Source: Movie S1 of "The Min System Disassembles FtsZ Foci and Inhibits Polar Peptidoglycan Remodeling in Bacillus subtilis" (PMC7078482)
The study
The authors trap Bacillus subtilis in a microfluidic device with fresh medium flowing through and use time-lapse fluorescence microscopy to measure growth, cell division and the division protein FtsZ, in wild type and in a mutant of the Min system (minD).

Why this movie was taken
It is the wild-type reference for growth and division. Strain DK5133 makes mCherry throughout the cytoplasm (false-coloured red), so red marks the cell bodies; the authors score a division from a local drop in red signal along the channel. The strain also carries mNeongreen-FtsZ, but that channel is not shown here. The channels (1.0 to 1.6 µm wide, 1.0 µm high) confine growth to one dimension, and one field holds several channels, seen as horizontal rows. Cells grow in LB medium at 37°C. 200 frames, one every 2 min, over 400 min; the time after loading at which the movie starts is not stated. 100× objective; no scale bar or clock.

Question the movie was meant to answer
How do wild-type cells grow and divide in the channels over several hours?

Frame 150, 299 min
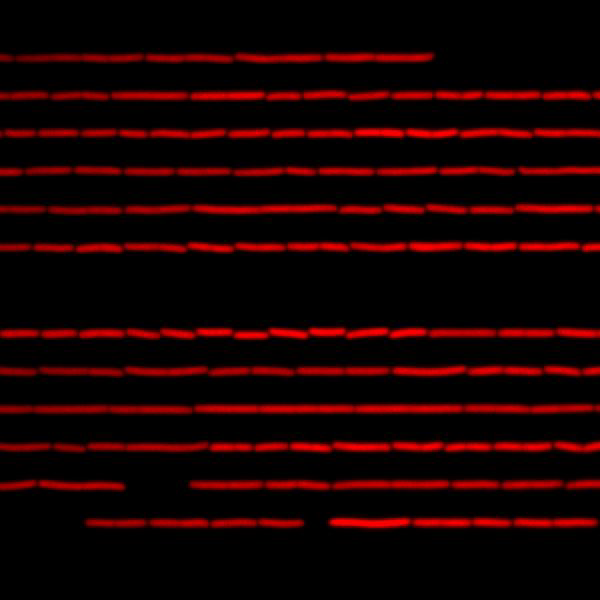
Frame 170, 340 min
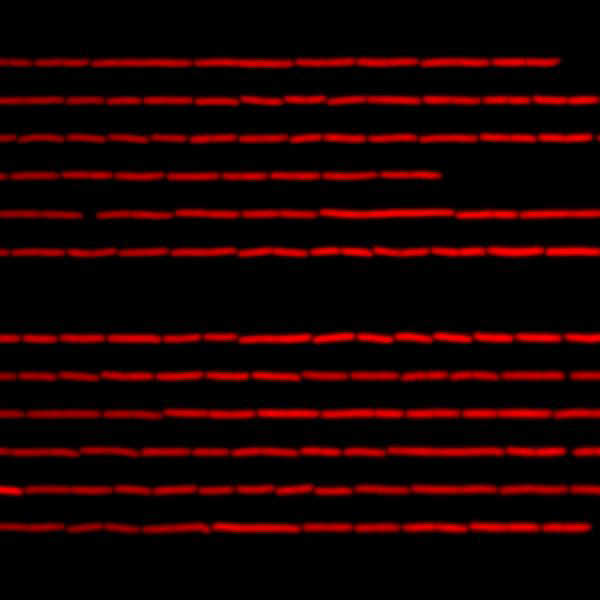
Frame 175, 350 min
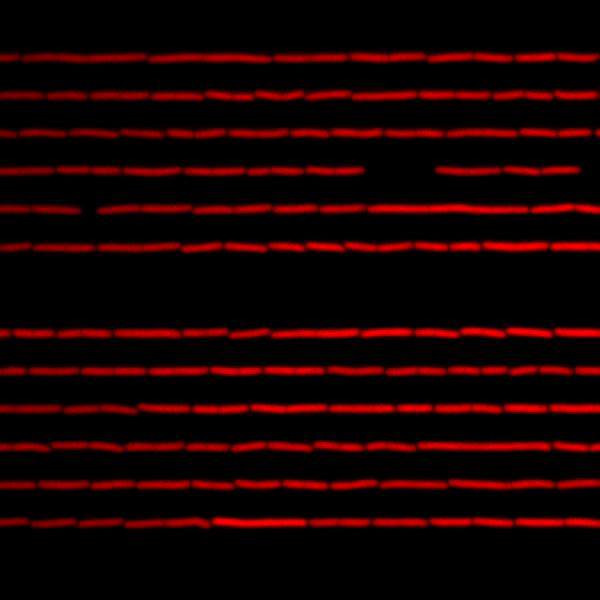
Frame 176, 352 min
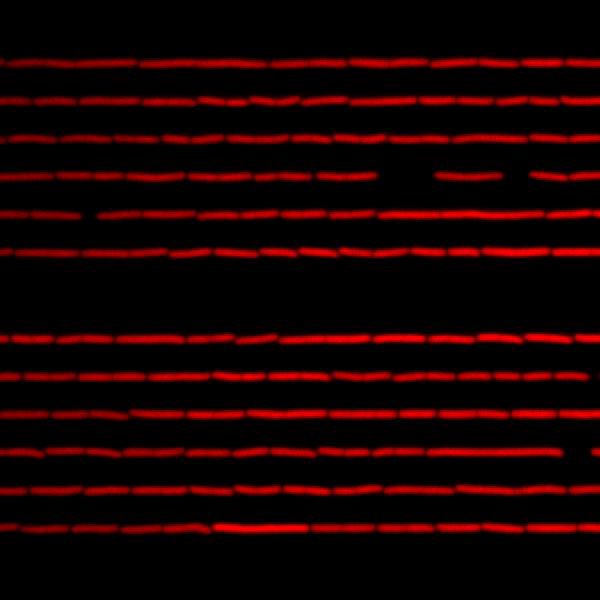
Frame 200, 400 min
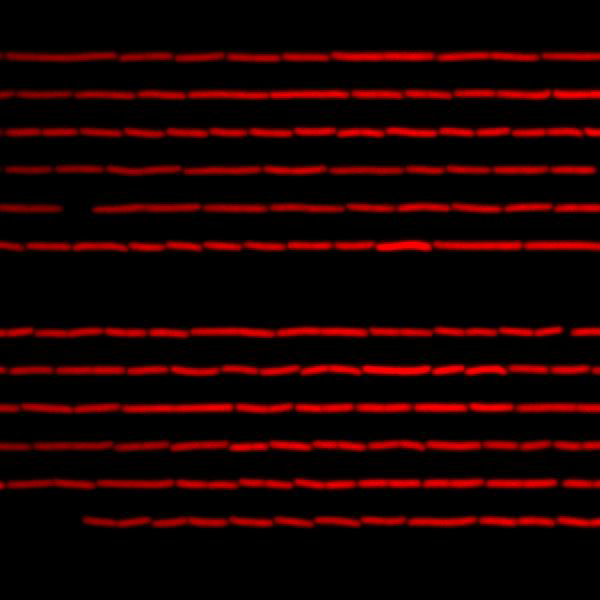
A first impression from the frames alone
Three adjacent cells in one channel brighten, slow and lyse, including two sisters about 17 min apart. Frames: a gap opens inside the column by 293-295 min beside a very bright body. That body is gone by 310 min. A further long body in the same channel is at the display ceiling at 350-376 min and has been replaced by a gap at 388 min, with cells still on both sides. Notes: these bodies grew little and had no condensed FtsZ ring in the companion movie. Inference: deaths clustered among close relatives or neighbours suggest inherited damage, prophage induction, or harm passed from a lysing neighbour. Established: prophage endolysin can lyse a B. subtilis subpopulation. The roughly 70 min between the sister deaths and the third argues against one instantaneous shock.

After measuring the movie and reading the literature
Two sister bacteria burst 16 minutes apart
In a wild-type Bacillus movie, two sister cells slowed, brightened, lost their division rings and burst 16 minutes apart, and a more distant relative did the same 68 minutes later although its own sister, lying between them, survived; with one sister pair among six lost cells, an inherited cause is possible but not shown.

What could not be tested comes first. Whether deaths follow kinship or contact needs many fields; cause needs a damage reporter and strains cured of prophage and pBS32. None is available, and the one count possible here is mixed: one sister pair among six lysis-like losses.

The losses are real. In the bottom channel C1, C2 and C3 are each present in one frame and absent two minutes later (frames 147, 155, 189), with neighbours unmoved. A faint green remnant stays in the C3 gap. Lysis is the sensible inference.

Three parts of the first reader's account fail. The cells were not all adjacent: C1 and C2 are sisters, born at frames 132-133, but X, the sister of C3, lay between C1 and C3. "Grew little" fits C1 and C2, which were slow from birth (doubling about 72 and 80 minutes), but C3 first grew normally and more than doubled in length before slowing. And FtsZ rings were not absent. C1 and C2 had foci as bright as their neighbours' (peaks 254 and 253) that later weakened; C3 reached 191 and then fell below 93, against a control median of 244. C3's total red rose to the end while elongation slowed, which explains its brightening.

For C1 and C2 a shared origin is the best explanation, about 60%. They were abnormal before either burst, and the cells flanking the pair, X and the right-hand neighbour, lived and divided. C3 is weaker evidence: its sister and its aunt's line survived.

Other losses count against a general rule. In row 4, two ring-bearing cells vanished at frames 71 and 92. They were not sisters; the second was a daughter of the first one's contact neighbour. That case favours contact or place over kinship. A row-10 cell shrank, brightened and vanished within six minutes, and both its flanks lived. In the minD field two adjacent, probably sister, cells lysed about half an hour apart by this fast route. The slow route was seen only in S1/S2, which are one field.

The paper says nothing about lysis in the passages searched, and Figures 1-6 do not show it. Fate clustering among kin is known in drug-stressed E. coli, and damage-induced SigN death is known in this ancestral background. A prophage or SigN-type programme is plausible but untested. What is left as new is one filmed pedigree of sister lysis in unstressed wild type, chosen after the fact. It is a lead for counting, not evidence of inherited death.

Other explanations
(1) Contact harm, ~15% for C1/C2, not excluded in general. AGAINST: X touched C1 and the cell right of C2 bordered C2, and both lived and divided (2 of 2 flanking cells). FOR: in row 4 the cell lost at f92 is a daughter of the contact neighbour of the cell lost at f71; those two were not sisters (septum between them since at least f41). 
(2) Local channel or position effect, ~20%. FOR: the three row-11 deaths fall at x~210-420, row 4 loses two cells at x~50-100. AGAINST: neighbours at the same place grow normally.
(3) Independent spontaneous deaths: ~10% for C1/C2; ~50% for C3.
(4) Defocus, washout or display artefact: <3%. 
(5) Brightening by sudden shrinkage: true of the row-10 cell (89->78 px, peak 199->244, summed red 125->131 at f139; gone f142), not of C1-C3, which kept lengthening.

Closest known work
Nearest opened: PMC3527273 (by keyword): E. coli under low streptomycin, survival/death and stress state cluster in sublineages with memory up to three generations. Same: fate shared by kin. Differs: species and imposed drug; here no drug was added, but n is 1 pair.
PMC6751061 (opened by keyword): LexA-repressed SigN on pBS32 causes death after DNA damage in the 3610 background. Differs: mitomycin, bulk culture, no pedigree.
PMC13729185 (opened by keyword): growth-arrested small cells lyse in ytr mutants; differs in cell size and genotype.
PMC6813450 (opened by keyword): B. subtilis in channels; odd long or non-dividing cells excluded; no lysis account found.
PMC5589764 (abstract only): prophage endolysin kills a B. subtilis subpopulation; no pedigree in what I read.
Left as new: one filmed pedigree of sister lysis with growth, reporter and FtsZ curves.

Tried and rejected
Gap detector: 26 WT and 13 minD hits, many from column-edge washout or column shifts, so used as an inspection list; the 6 WT losses are my reading of it, and small cells could be missed. Neighbour-relative brightness screen: noisy from mis-segmentation, though row 11 had 22 flagged cell-frames against 6 or fewer in other rows. First C1 trace locked onto C2; replaced by a check. My first statement that C1-C3 never had condensed rings was rejected by a check. My first reading that contact is ruled out was narrowed by the row-4 pedigree. Row 4 gap at f165 is the column pulling apart. minD f197-198 losses are at an open column end.

